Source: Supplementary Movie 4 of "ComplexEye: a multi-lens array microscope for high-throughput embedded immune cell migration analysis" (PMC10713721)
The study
The authors build a microscope with 16 small glass lenses at the spacing of a 96-well plate. The optics move and the plate stays still. They use it to film and track immune cells in many wells and to test compounds on neutrophil movement.

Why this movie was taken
It is an example of a one-hour recording of neutrophils freshly isolated from healthy human donors, plated on a flat-bottom 96-well plate and treated with fMLP, a bacterial formylated peptide that binds formyl-peptide receptors (10 nM in the standard assay). The image is bright-field, in greyscale, with no stain or fluorescent marker. It is a single panel showing one field of one well; no untreated control is shown. In the standard assay, plates are kept at 37 °C for 20 min before imaging. Real time between frames is 8 s; the printed clock (h:min:s) runs from 00:00:00 to 00:59:20. Scale bar 50 µm.

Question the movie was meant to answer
What do the position and shape of individual neutrophils do over one hour in fMLP, and how do the focus and field of view behave during the recording?

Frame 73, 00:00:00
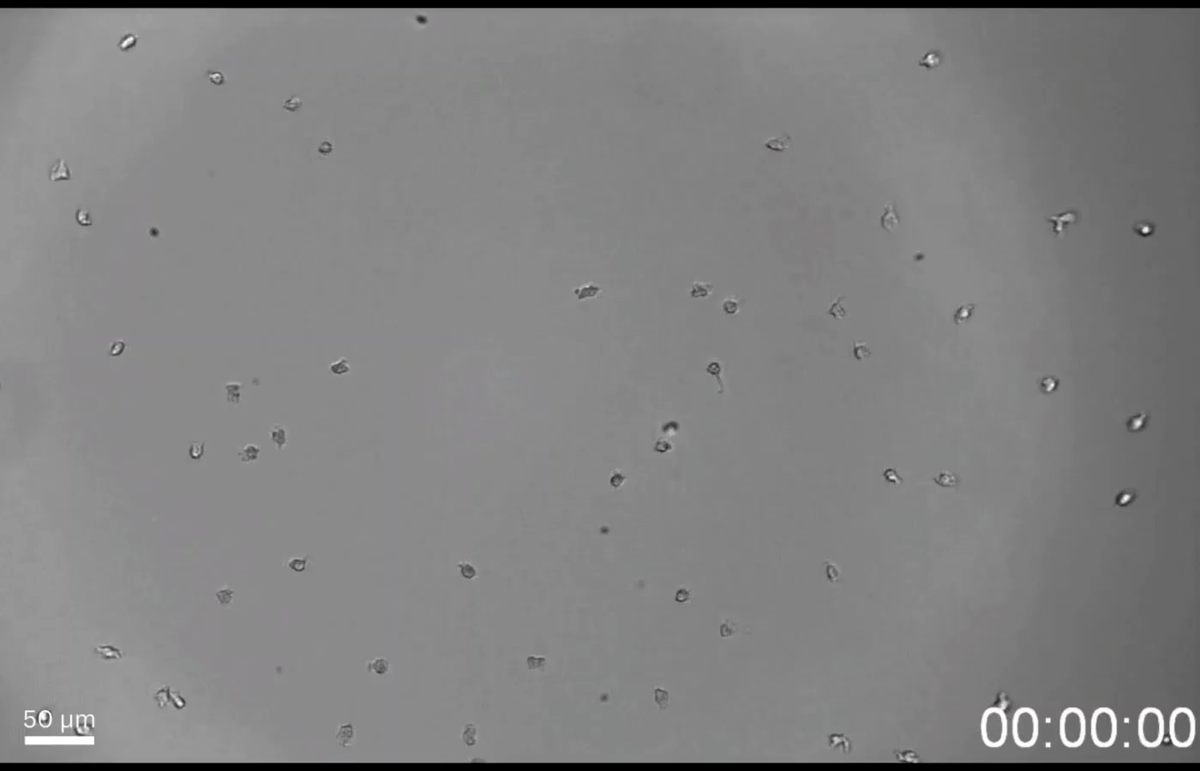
Each cell here is a human neutrophil, a short-lived phagocyte that crawls toward bacteria without needing strong adhesion. Its formyl-peptide receptors bind fMLP and signal through Gi; work in other neutrophil preparations shows that this drives PI3K and Rac to build branched actin at a leading lamellipodium, while RhoA and myosin II contract the rear, or uropod. If fMLP is uniform in the well, as is likely, it gives cells no direction to follow, so each should choose its own front and wander (chemokinesis). The recording tests how long each cell keeps its polarity, and how far it travels.

The neutrophils already look activated, as expected if fMLP acted during the warm-up before imaging, although adhesion to the plate could contribute and no untreated well is shown. Many are flattened and irregular, with ruffled or angular edges about 10–20 µm across; one trails a thin process roughly its own length or longer, probably a stretched uropod or retraction fibre. Others remain compact and rounded, so activation is uneven. Cells are sparse and mostly separate, with no shared orientation. Toward the field's edges they look brighter, probably through optics and focus, so brightness there should not be read as rounding. Movement cannot be judged yet.

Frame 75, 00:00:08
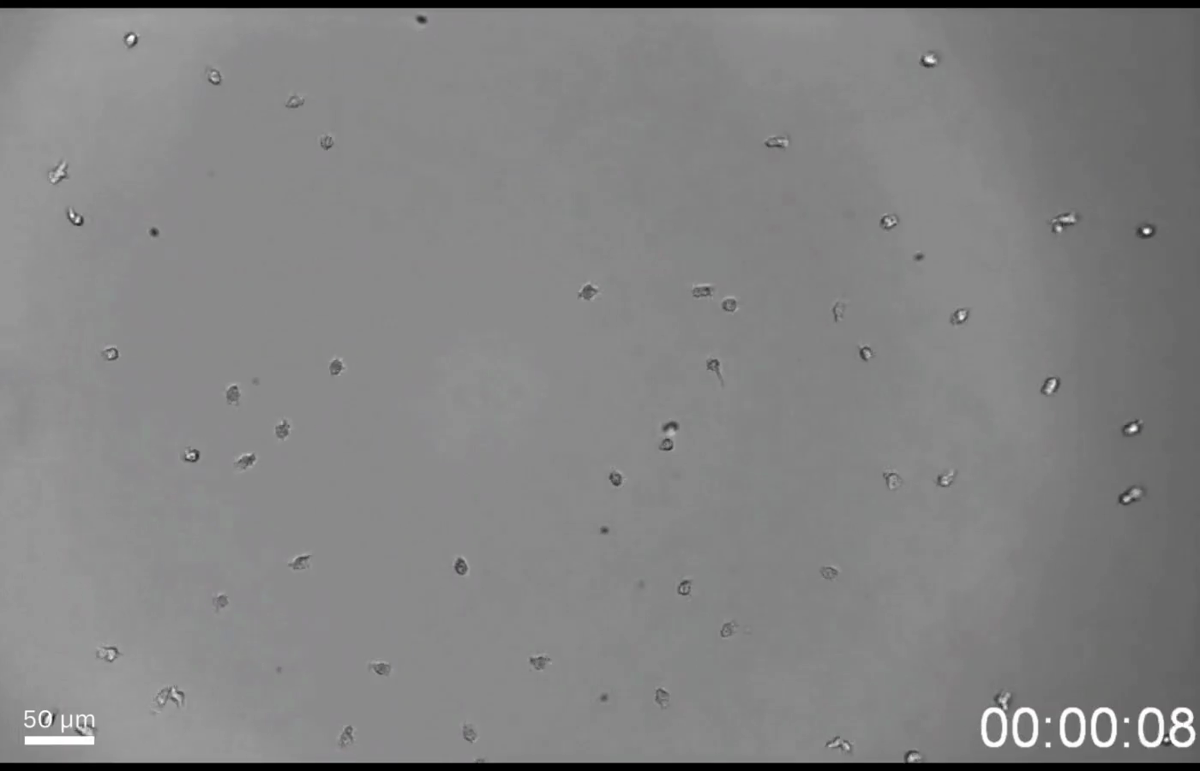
The neutrophils are remodelling their edges and beginning to wander independently, as expected if each builds its own front without a shared directional cue. Several shift by about 4–6 µm in 8 s while the small dark specks between them stay put, so stage drift is not the cause. Neighbours head in different directions: in the small group left of centre, one cell shifts one way while the two beside it shift roughly the opposite way. These steps would equal 30–45 µm/min, faster than usual neutrophil crawling, so part of each is probably shape change moving the cell's apparent centre.

Outlines change just as quickly. Elongated cells become compact and rounded ones grow angular, consistent with rapid actin assembly at protrusions and myosin-driven retraction, though neither is labelled. The cell with the long process shifts only about 3 µm, but the hooked tip of its tail straightens and follows by about the same amount, so its rear is already starting to come free; a small ruffle on the opposite side is probably a new front. One interval cannot show whether any direction persists.

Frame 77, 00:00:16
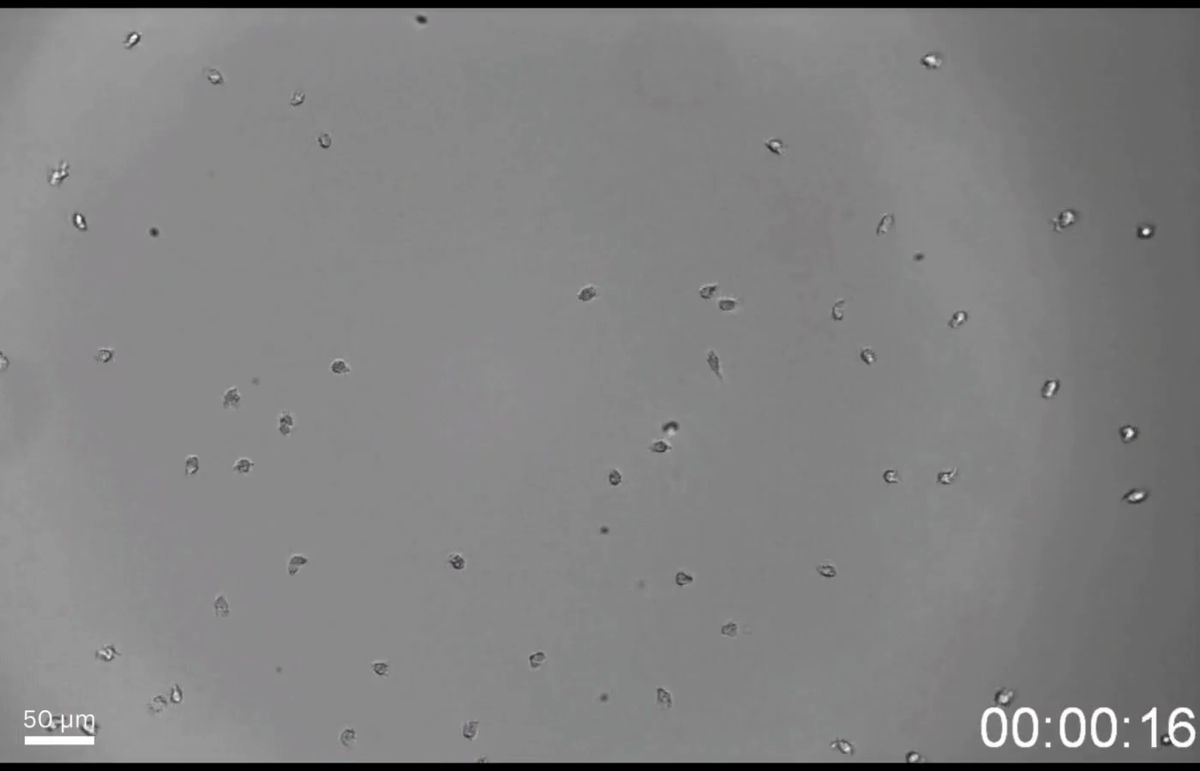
The neutrophils keep rebuilding their front and rear within seconds. The cell with the long process is now a broad spindle: its opposite end has advanced about 6 µm and the tail, its tip drawn in by a further 4–5 µm, has shortened and thickened at its base. The rear is probably releasing as actomyosin contracts, though cytoplasm may also be moving into the process.

Contacts between cells appear brief. Near the scale bar, what looked like one branched outline is now two bodies, probably touching neutrophils moving apart, since division is not expected in these post-mitotic cells.

Movement remains uncoordinated. Some cells shift about 5–7 µm while others stay nearly in place, and the specks remain fixed. In the close pair near the centre, the lower cell elongates and moves sideways while its dark, crescent-like neighbour keeps the same place and outline, as the specks do; it may be a refractile particle or a dead cell rather than a crawling neutrophil.

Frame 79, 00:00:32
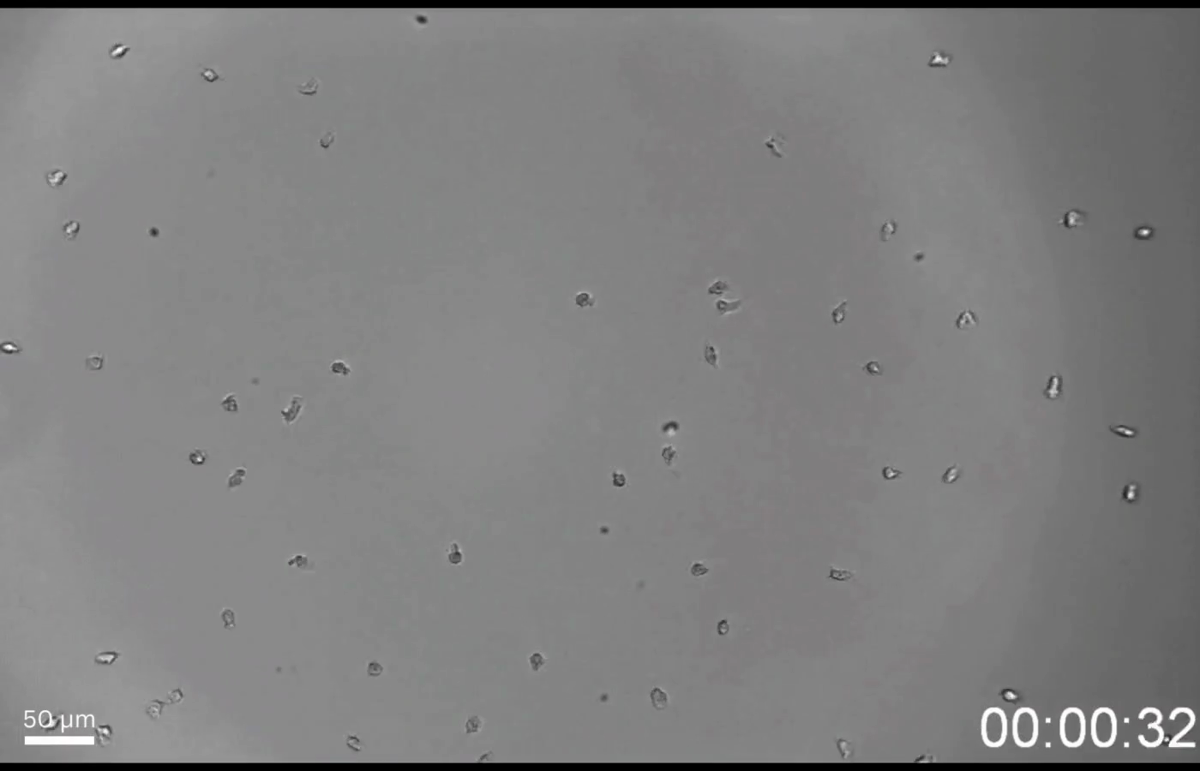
The fastest neutrophils now truly translocate: several move about 10–13 µm in 16 s, roughly a body length, while the specks stay fixed. That is still 35–50 µm/min, so my earlier suggestion that shape change inflated the steps explains only part of them. Directions still differ between neighbours, as expected for chemokinesis.

Other cells spend the interval reshaping. At lower left, a crescent-shaped cell draws into a compact body with a side knob almost in place, and a rounded cell to its right puts out a blunt process without much net movement. Protrusion and travel are therefore separable; a new front probably needs traction and rear retraction to carry the body with it. The once long-tailed cell advances about 6 µm while its tail tip is pulled in by about 10 µm, which favours rear release over cytoplasm flowing into the process.

The dark crescent-like body near the centre keeps both position and shape while the adjacent cell moves off, so nothing yet shows that it is a live neutrophil.

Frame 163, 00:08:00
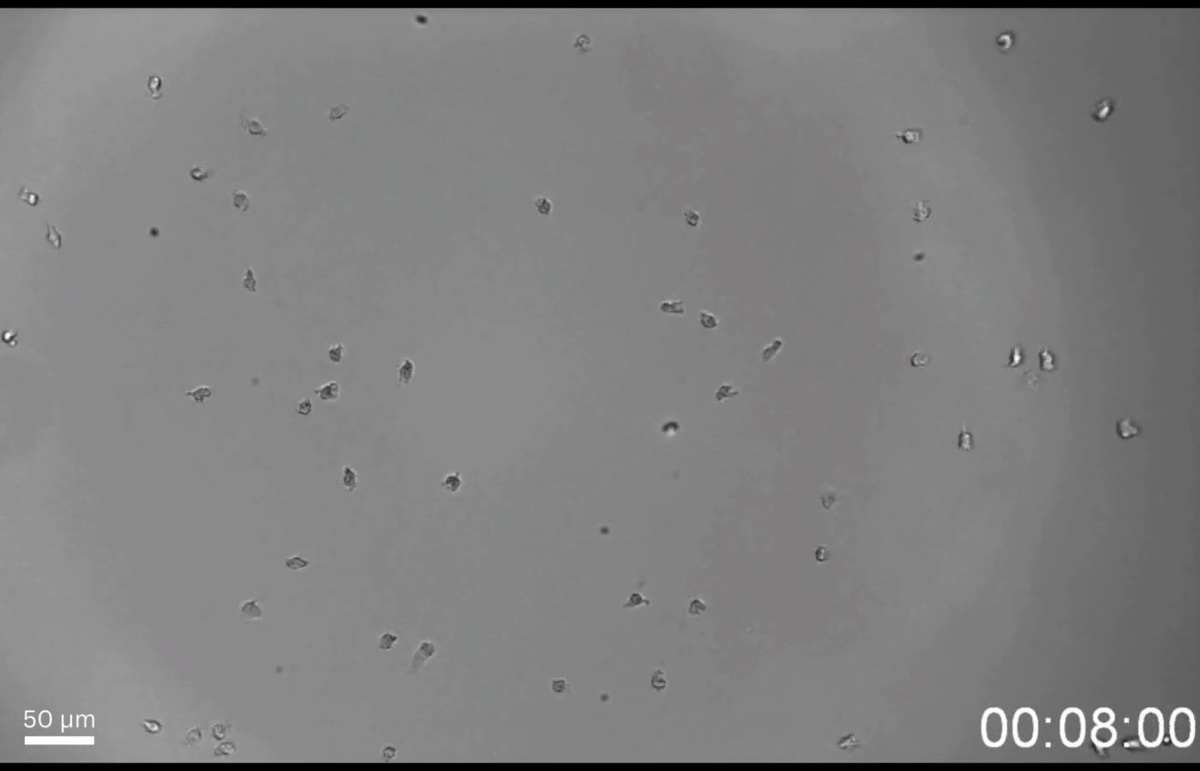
The neutrophils hold a direction for minutes, then lose it and choose another, as expected of persistent random walks without a shared cue. One cell left of centre, followed at 72–80 s spacing, runs about 90 µm in nearly 4 min (roughly 25 µm/min), slows for over 2 min, then heads back about 40 µm. Its net displacement is only about 50 µm, so the 35–50 µm/min steps I reported overstate longer-term travel. The pause and reversal probably mean its Rac/actin front collapsed and re-formed elsewhere.

A cell below and to its left stays within about 12 µm throughout while its outline changes, so it protrudes without sustaining a dominant front or useful traction.

Several cells left of centre come together around 5:28 and then partly disperse. That favours chance encounters over swarming, though brief local signalling is possible. One neutrophil crawls right across the dark crescent-like body between about 4:16 and 5:28, and the body re-emerges in the same place with the same outline. It behaves like the fixed specks, so it is probably a refractile particle or a dead, stuck cell.

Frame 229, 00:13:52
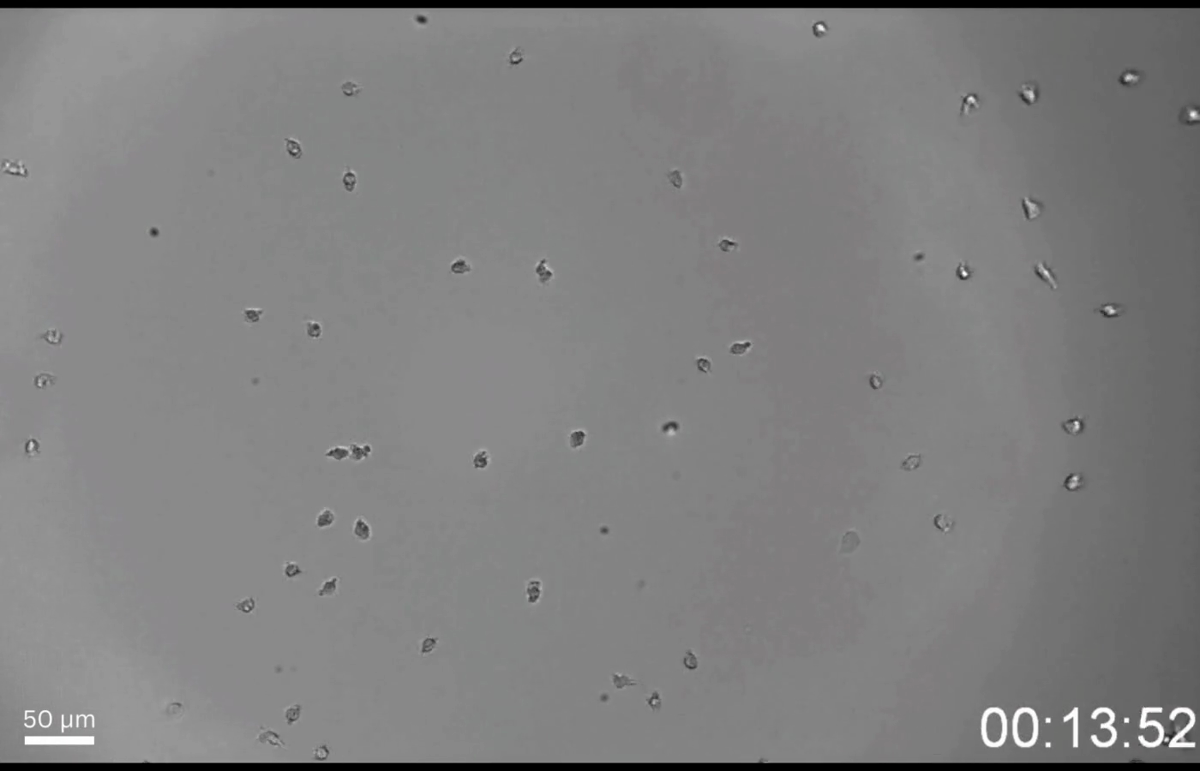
The neutrophils are still cycling between runs and stalls nearly 14 min into the recording, so any formyl-peptide receptor desensitisation has not stopped crawling, though with no untreated well the share due to fMLP is unknown. One cell left of centre crawls about 30 µm in 2 min, stays within about 10 µm for 2 min, then sets off the opposite way, covering nearly 60 µm in the next 2 min. It is compact and almost free of projections while stalled, then angular again as it restarts, which supports my guess that the front collapses and re-forms elsewhere.

Another cell runs about 85 µm in 2 min toward the dark crescent-like body, stopping roughly 60 µm short; it stretches to roughly 23 µm, then shortens and lingers. Its front probably outran its rear until myosin contraction pulled the rear in.

Two cells now touch at left, but neighbours stay scattered, so swarming remains unlikely. The crescent-like body is unchanged, and the specks have not shifted.

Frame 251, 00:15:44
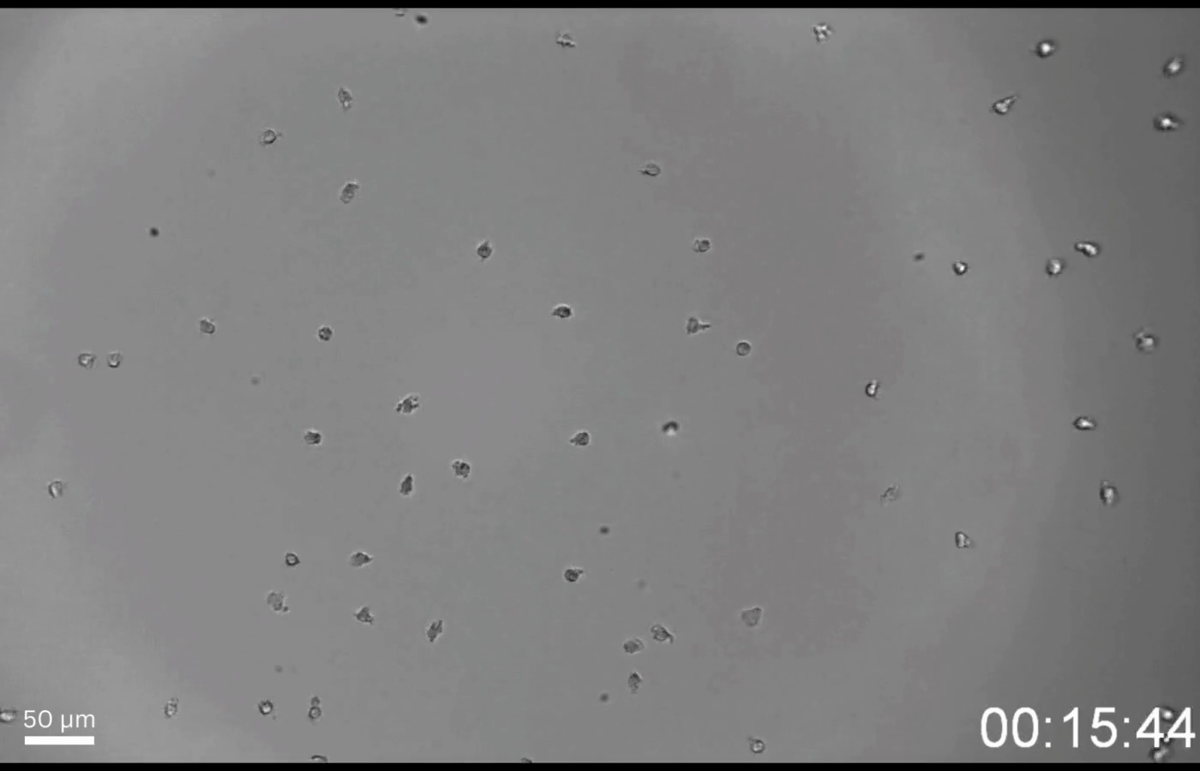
The neutrophils separate into those that hold one front and those that only rework their shape. At lower right, a very faint cell, whose low contrast suggests it is spread thin, glides about 90 µm in 112 s without turning. That is nearly 50 µm/min, so the fast steps seen early on can be sustained for minutes by some cells. By contrast, a cell up and to the right of the crescent-like body, which crawled in from about 75 µm away during the first 14 min, stretches to about 20 µm and by 14:56 has rounded up almost where it began, probably because its front failed to win traction before contraction pulled it back. A cell left of the crescent-like body keeps changing outline but stays within about 10 µm.

The two touching cells overlap, remain in contact until about 14:32, then part to nearly 60 µm. One stretches as they separate, perhaps through brief adhesion or its own new front. No neighbours gather around them, which again argues against swarming. The crescent-like body and specks remain fixed.

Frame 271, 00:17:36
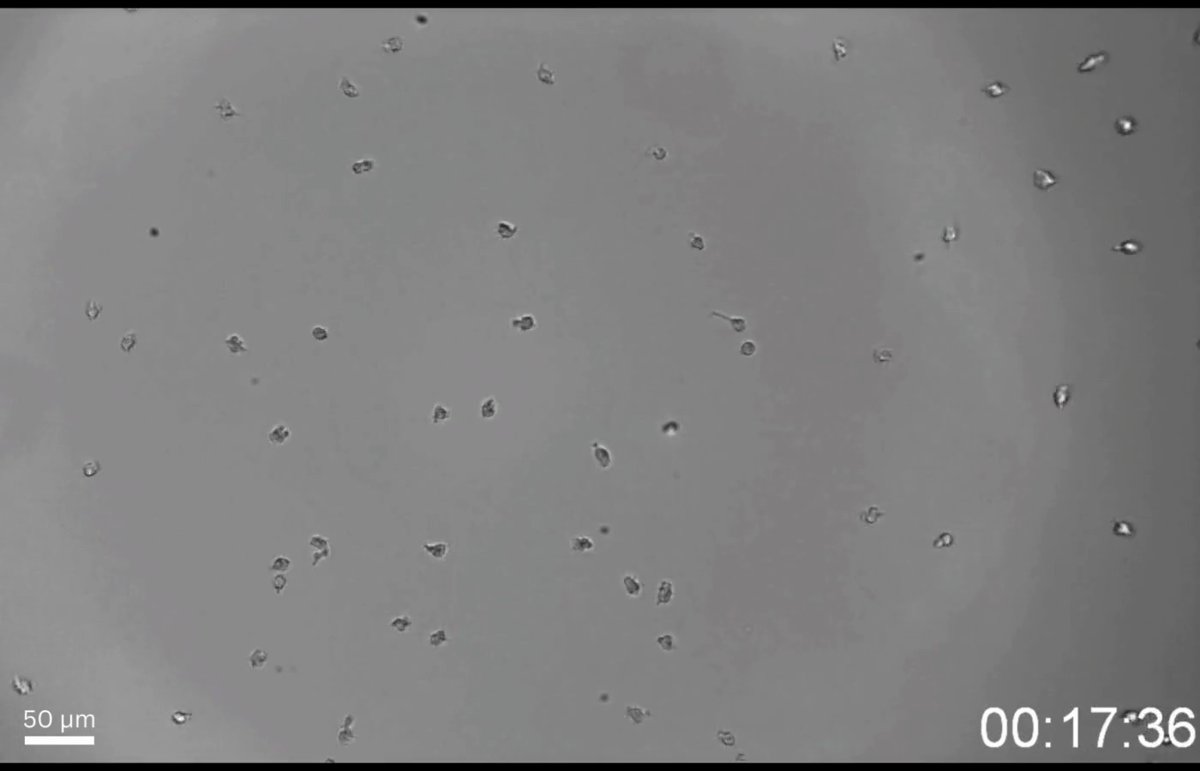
The neutrophils now show that a cell's rear, as well as its front, can limit travel. The cell left of the crescent-like body, which I described as reworking its shape in place, holds position for about another minute, then stretches into a dumbbell about 25 µm long by 17:20. It shortens forward by 17:36, ending nearly 20 µm away with a small knob behind, probably a retracting uropod. Up and to the right, another cell advances about 30 µm, but its rear is drawn into a thin tail by 16:40. The body then stalls beside a rounded neighbour, the cell that stopped crawling at about 15 min, while the tail persists, perhaps because rear adhesions resist myosin-driven release.

Contacts remain brief: two cells left of centre come within about 18 µm, then part to about 35 µm. The faint glider appears to keep crawling until it meets a small group around 17:04, which soon loosens, again favouring chance encounters over swarming. The crescent-like body and specks remain fixed.

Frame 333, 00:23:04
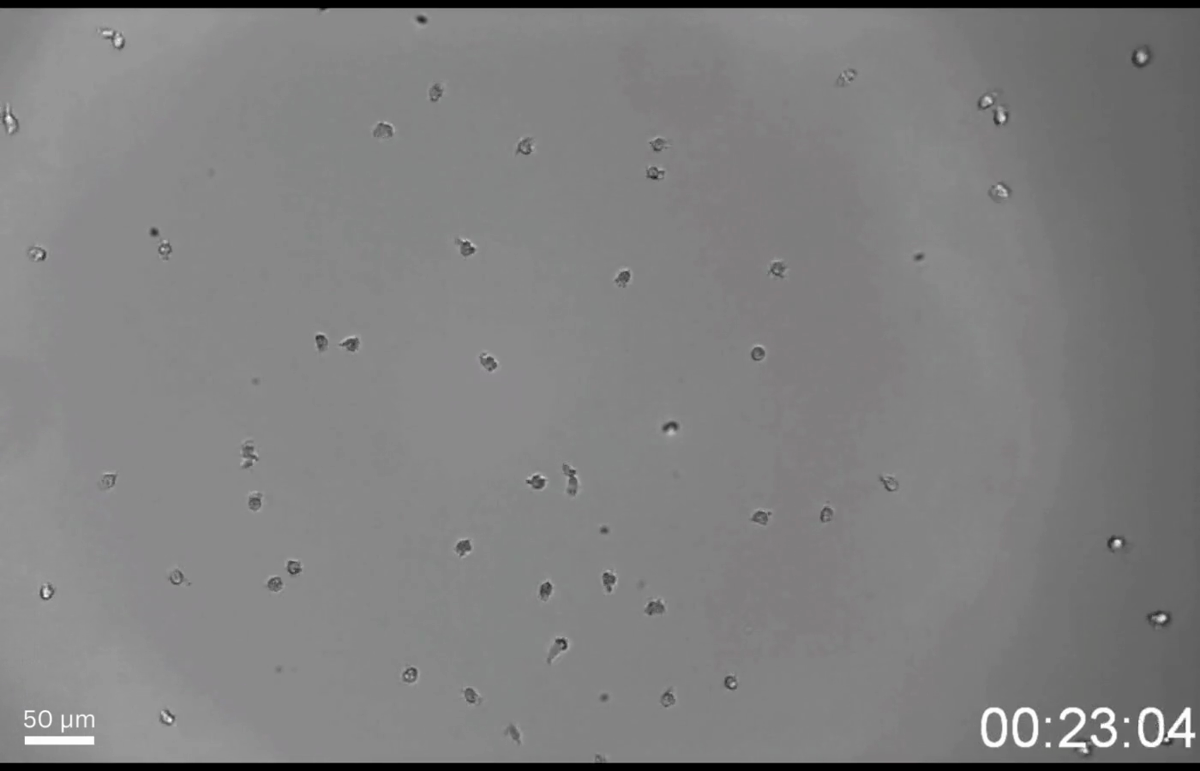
Losing a tail does not by itself restart a neutrophil. The cell with the thin tail has drawn it in to a stub by 18:24 and completely by 19:12, yet its body stays within about 10 µm beside the rounded neighbour for roughly another 90 s. It leaves only after ruffling on a new side, roughly at right angles to its old axis; by 21:20 it is clear, and by 23:04 it is nearly 50 µm from its starting point, angular and tailless. Rear retention may have slowed it at first, but the last part of the stall probably reflects the time needed to build a new front. The neighbour stays nearly round and moves less than 10 µm, so proximity alone did not mobilise it.

Rounding is also reversible. A cell above this pair is compact and dark at 18:24, then crawls on, ending almost 60 µm from its 17:36 position.

Two adjacent cells near the centre diverge: one probably travels about 75 µm between 18:24 and 22:08 (roughly 20 µm/min), then appears stretched beside another cell, while its former neighbour lingers within about 15 µm from 20:16. At left, two cells touch around 21:20 and separate to about 20 µm without drawing in others. The crescent-like body and specks stay fixed.

